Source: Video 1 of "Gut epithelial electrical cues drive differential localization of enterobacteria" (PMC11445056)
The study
The authors measure electrical currents and potentials in mouse caecum epithelium, follow where Escherichia coli and Salmonella Typhimurium settle on it, and test in vitro how bacteria behave in an applied electrical field.

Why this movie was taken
It is part of the in vitro field tests, in which E. coli and Salmonella were filmed separately and together. The label reads "E. coli K12", a commensal-derived, O-antigen-deficient strain made to express the red protein dTomato. The single greyscale panel appears to be fluorescence, so bright objects should be bacteria, in or out of focus. Cells are in motility buffer in a sealed glass-bottom channel about 120 µm deep, seen with a ×40 oil objective. Most experiments used 2 V/cm. One frame per second; the printed clock runs 00:00 to 04:00 (4 min). No scale bar is visible. The supplied caption does not say when the field is on, or its polarity in this movie.

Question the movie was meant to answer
How do E. coli K12 cells move when exposed to an electrical field, and does the field affect their direction or speed?

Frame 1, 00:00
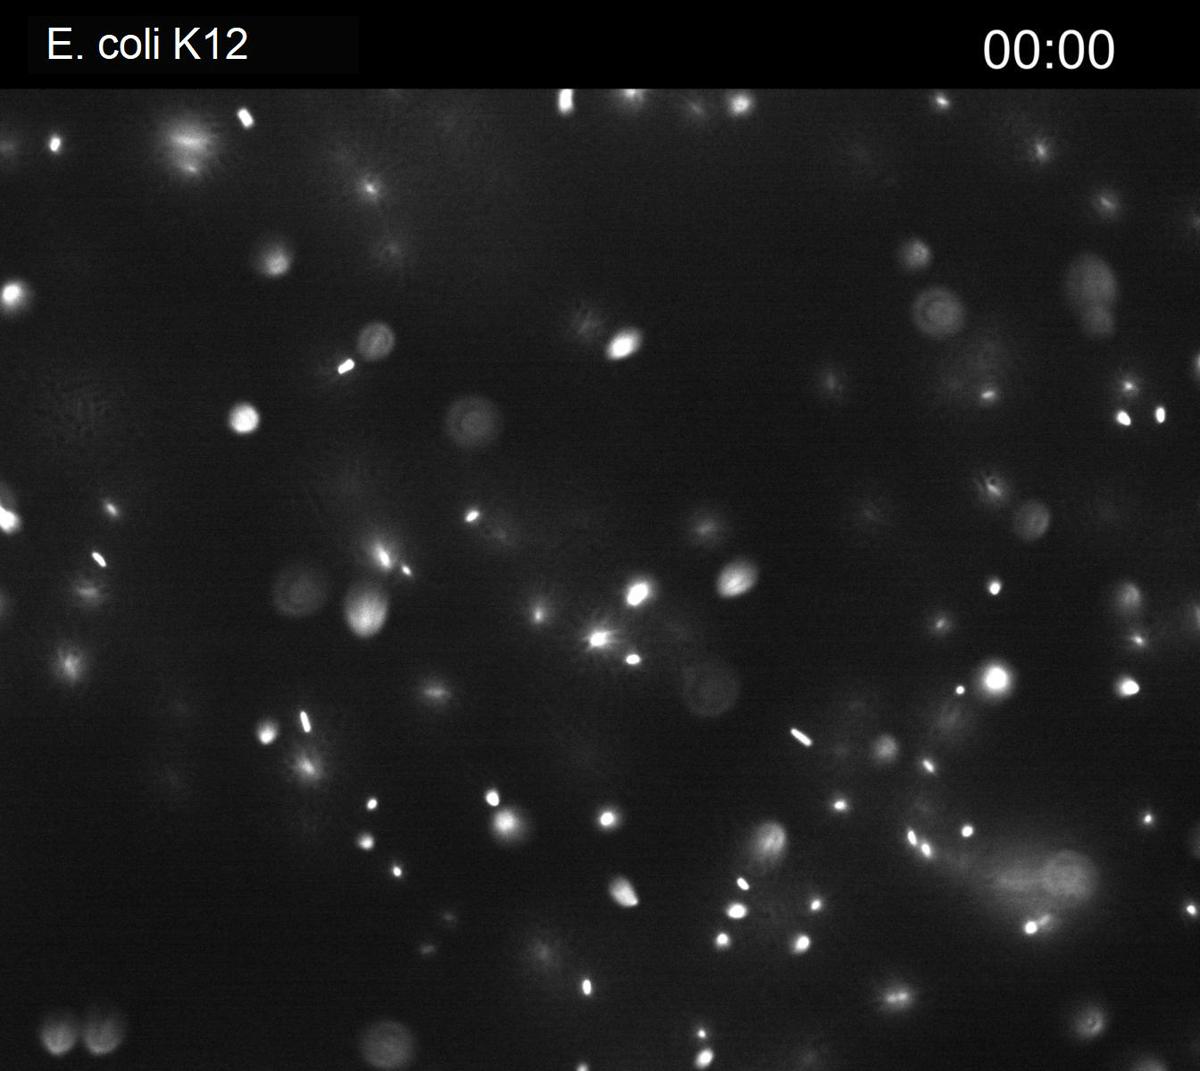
The system is a dilute suspension of E. coli K12 living throughout a channel about 120 µm deep, with each cell made visible by its own dTomato. In other work, motile K12 cells swim by turning a bundle of helical flagella with motors driven by the proton motive force. They alternate straight runs with tumbles that reset direction, so without a gradient they wander at random. Motility buffer generally sustains swimming but little growth, so position should change far more than cell number over four minutes.

An applied field could act on this in several ways: by pulling on charge carried by the envelope and flagella, by orienting swimming cells, or by driving electro-osmotic flow along the charged glass. Without O-antigen, K12 exposes its LPS core, which probably alters its surface charge and drag compared with strains that carry a full coat.

At 00:00 the population is scattered, mostly as single cells. The sharp short rods lie at varied angles with no obvious shared axis, and the compact spots may be rods seen end-on. The broad discs and haze are probably cells at other depths, not larger cells. A few close pairs could be dividing cells or chance neighbours. One frame cannot separate swimming, drifting and stuck cells, nor show whether the field is on.

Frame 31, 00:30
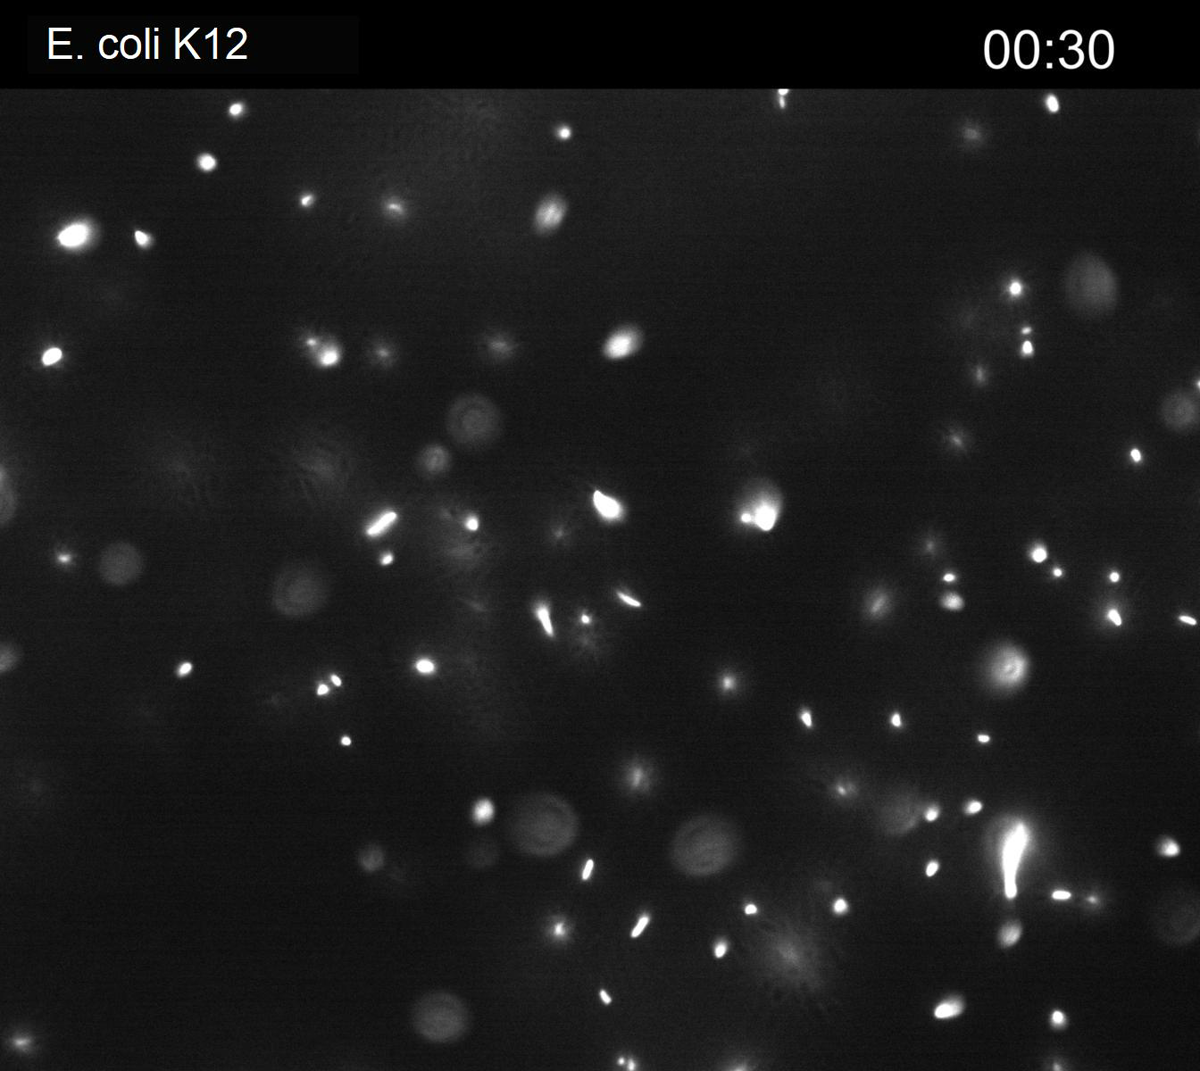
The K12 population mixes locally, with no common direction. Neighbours followed for four or five seconds typically shift by less than one body length, and over longer times their spread grows much as diffusion predicts. In other work vigorous E. coli swim tens of micrometres per second, so these cells are probably moving mainly by Brownian motion or weak swimming. Almost every bright cell still has a neighbour within about one body length a second later, so fast runners must be rare.

Over 30 s most of the arrangement reshuffles, and cells pass into and out of focus, so they also move in depth. Rods still point many ways, and no uniform drift stands out, giving no sign yet of field-guided movement. Whether the field is on remains unknown. A few cells barely move, probably because they are held on glass.

The haze near the lower right was not just ordinary cells out of focus, as I suggested: it sharpens into a body several times longer than its neighbours, turning nearly in place. This is probably an undivided filament, or a chain of cells, with higher rotational drag; its tapered look by 00:30 suggests it is tilted in depth.

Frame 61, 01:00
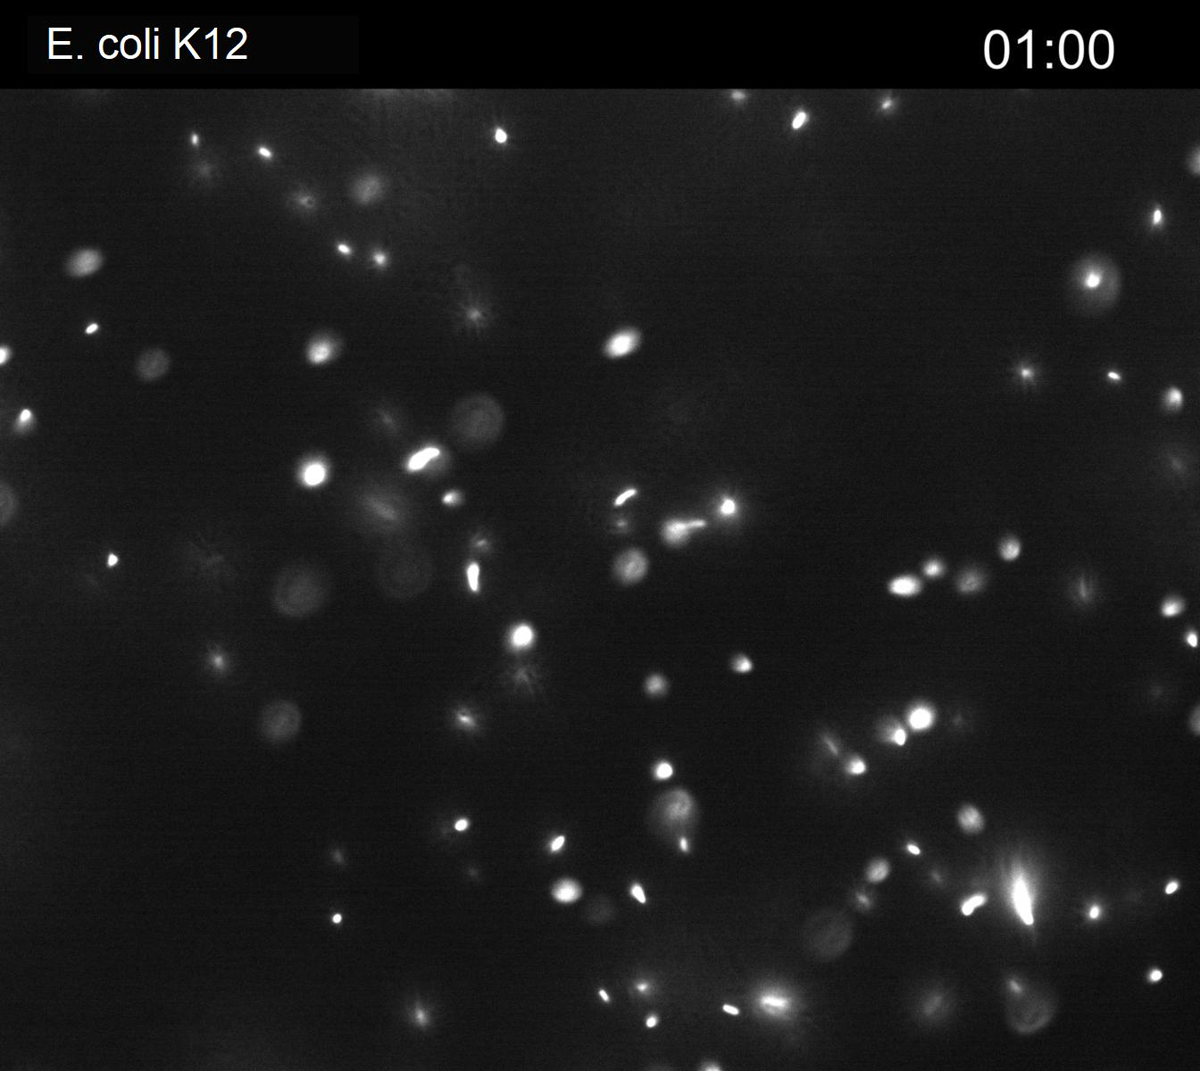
The K12 population keeps diffusing with no shared heading, so it still shows no visible alignment or drift that a field would impose. Two cells that stay traceable move only several body lengths in 30 s and in opposing directions, while changing focus and so depth. That pace suits Brownian motion of bodies this small. Jumps of more than about one body length in a second are almost absent, which further weakens the case for sustained swimming.

A few cells keep their position and focus throughout, including one bright, nearly focused cell that has not shifted measurably since 00:00. They are probably stuck to glass, and they show that the chamber itself is not moving. Against them, any strong, uniform electro-osmotic flow should have carried the free cells one way.

The filament tilts and creeps less than its own length, as high drag would predict. On the right, two rods appear to meet, pivot together and separate again within about 20 s, so some close pairs are probably chance encounters, not dividing sisters. Whether the field is on remains unknown.

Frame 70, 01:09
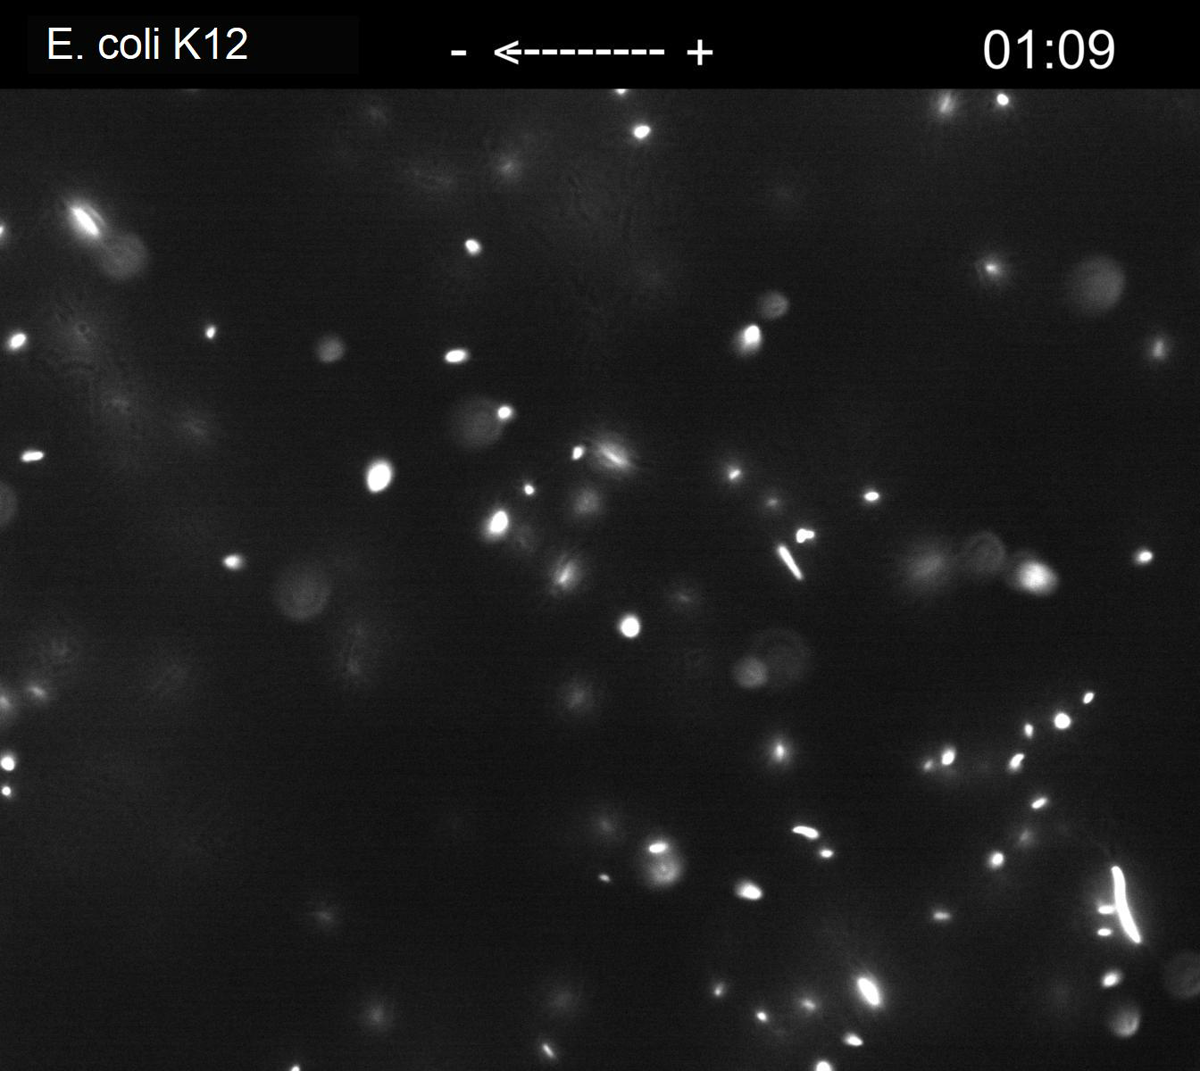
The K12 population is now carried as a body toward the positive electrode, the first directed movement in this movie. A polarity arrow pointing from + to − appears at 01:01, probably marking field on, but cells keep jiggling in place until 01:06. In the next second nearly all free cells shift the same way by about one body length, and from 01:07 they travel at roughly two body lengths per second, with no gradual ramp. Several defocused cells or particles stay put, so the stage has not moved. One bright cell that had held its place since 00:00 breaks away at 01:07 and is swept along, so the pull or flow is probably enough to detach a weakly held cell.

Single rods and the long filament travel at similar speeds, and the filament stays broadside to the field. Rods still point many ways. That fits passive electrophoresis of negatively charged envelopes rather than steered swimming, although bulk flow would also carry all sizes together. In a sealed channel, electro-osmosis along negatively charged glass normally drives a return flow toward the positive side at mid-depth, which could contribute. Both forces act within a fraction of a second, so the lag probably reflects switching or annotation, not a cellular response.

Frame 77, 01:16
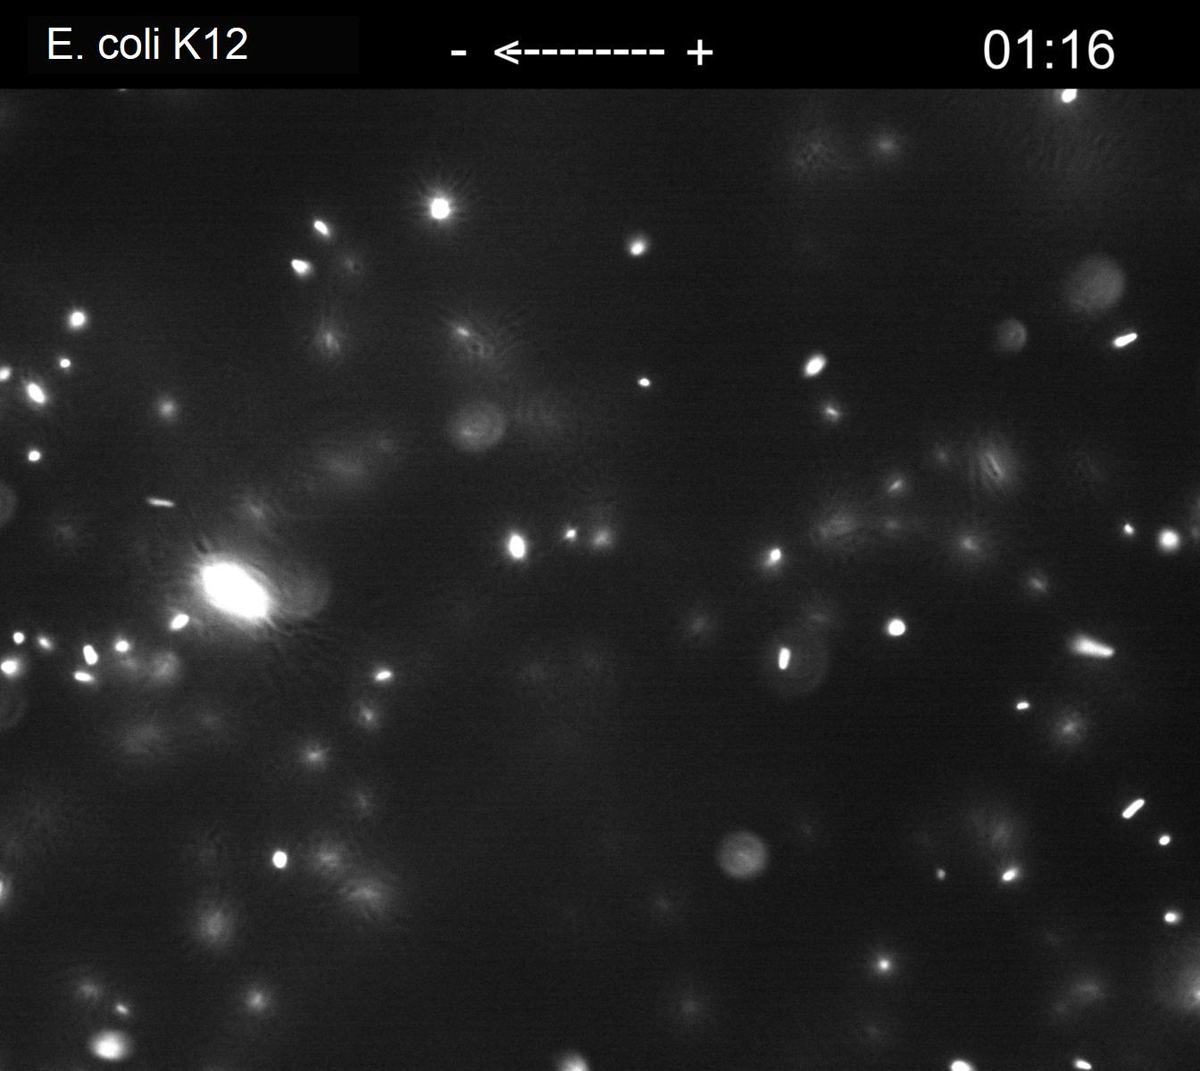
The K12 population keeps streaming toward the positive electrode, with no sign that cells reorient or adapt. Rods still point many ways, yet many sharply focused ones cover roughly one to two body lengths each second. The filament leaves on the positive side, while a much larger, tailed body, probably a clump or long filament, enters from the negative side and travels at a similar pace.

Speed now appears to depend on depth. Some cells with broad, disc-like blur do not move, probably because they are stuck to glass, and others with the same blur creep. One slow disc speeds up as it sharpens, while fringed, blurred cells, probably on the other side of focus, travel fast. Electrophoresis alone should pull similar cells equally at every depth, so this shear makes electro-osmotic return flow likelier than my previous note implied. Slowing near glass could also contribute. None of this requires steered swimming.

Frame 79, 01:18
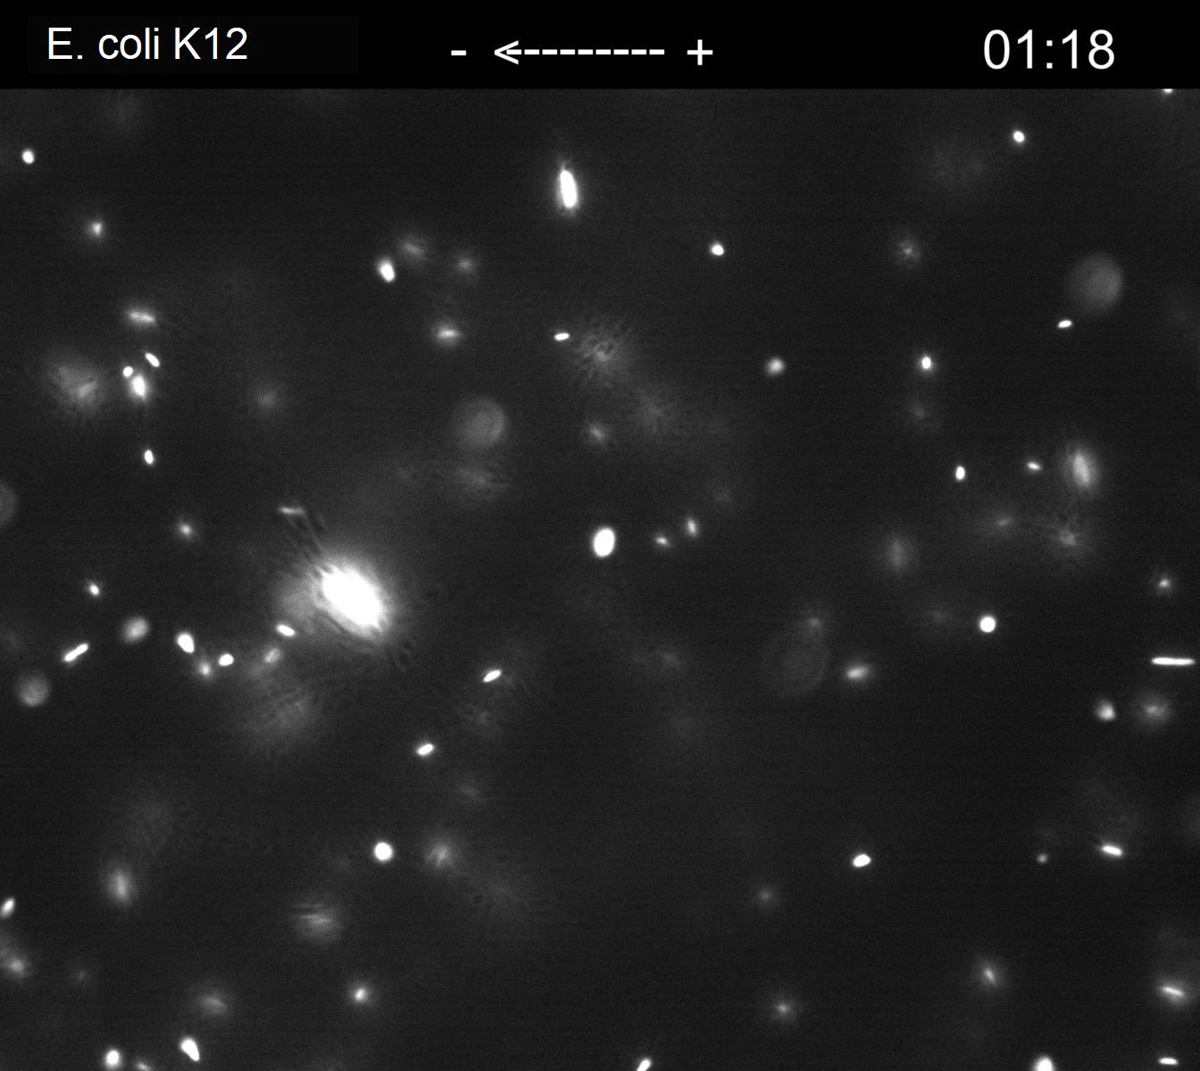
The K12 population is still carried toward the positive electrode at the same roughly two body lengths per second, with no cell seen turning back. If the scale bar in a companion movie of the same format applies here, that is about 5 to 6 µm/s. At 2 V/cm, that pace would suit passive electrophoresis or electro-osmotic flow, without flagellar swimming.

Individual cells now give better evidence for shear with depth. Two slow, disc-like cells, one in the lower middle and one toward the positive side, move at least twice as far in the second interval as in the first while sharpening. Neighbouring broad discs stay fixed, probably on glass. This fits cells moving out of slow fluid near a wall, and they probably change depth by diffusion.

The rods do not settle on a common axis: a short filament near the positive side turns along the field, while another rod swings from end-on to nearly across it. Shear or Brownian rotation could tumble both. The large body keeps pace with single cells despite its size.

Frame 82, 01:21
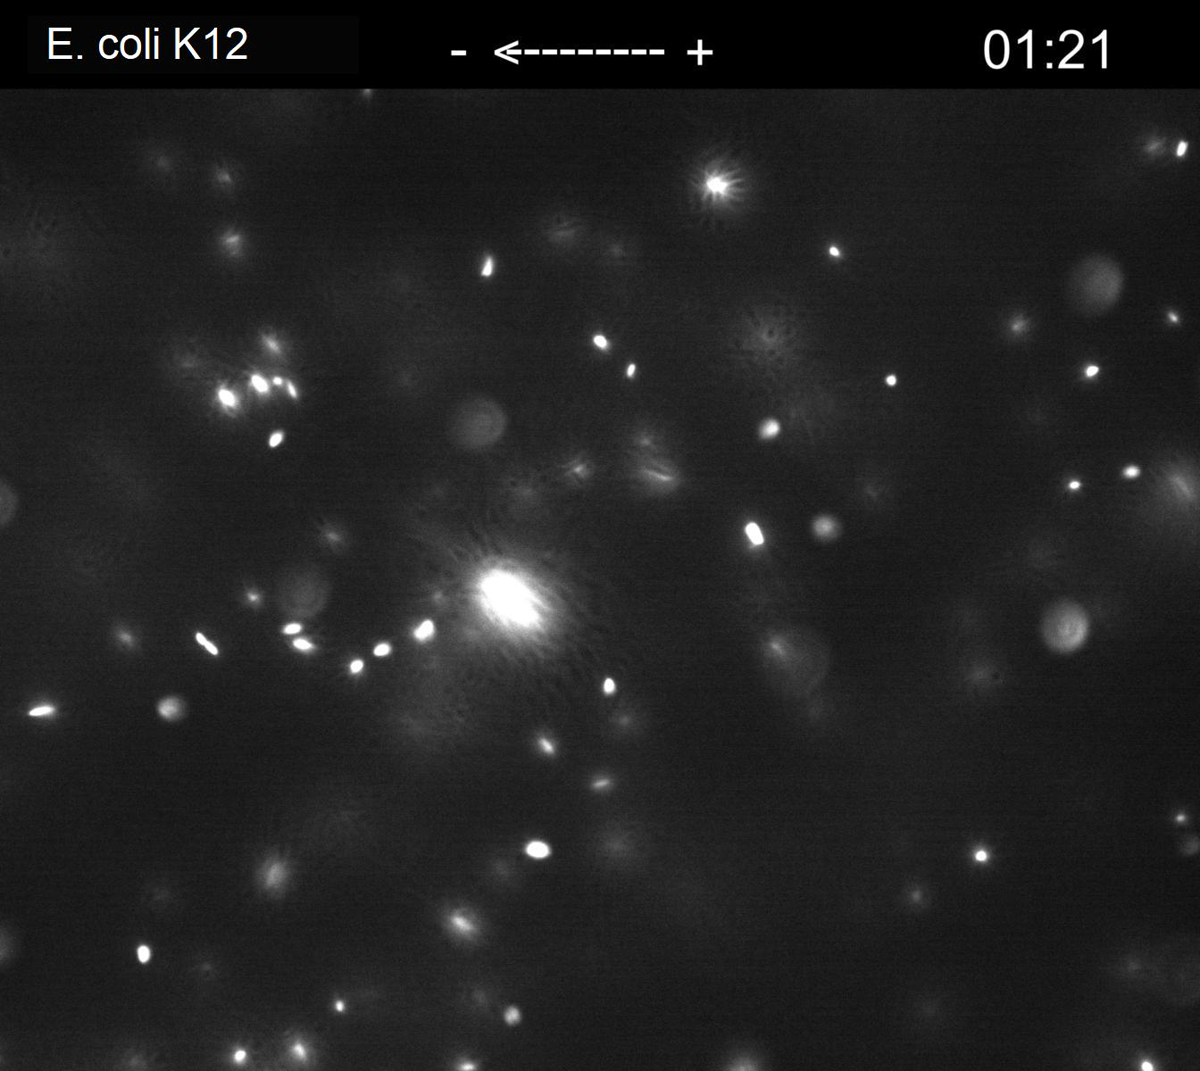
The K12 population keeps streaming toward the positive electrode, mostly at about two body lengths per second. No cell is seen turning back, and the large body still keeps pace. It slides off a faint disc that stays exactly in place, supporting the reading that such discs are cells held on glass at another depth.

Speed does not follow focus as neatly as my earlier notes suggested. Some sharp rods cover about half the distance of others, and one barely advances in the first second before picking up. Another slow, initially sharp cell swells into a broad disc like the stuck ones, yet its speed hardly changes. Shear with depth is therefore only part of the explanation; differences in surface charge or weak residual swimming could add to it.

A long cell lying across the field tips until nearly end-on without lagging, so its orientation does not seem to set its transport. That fits passive carriage better than steered swimming.

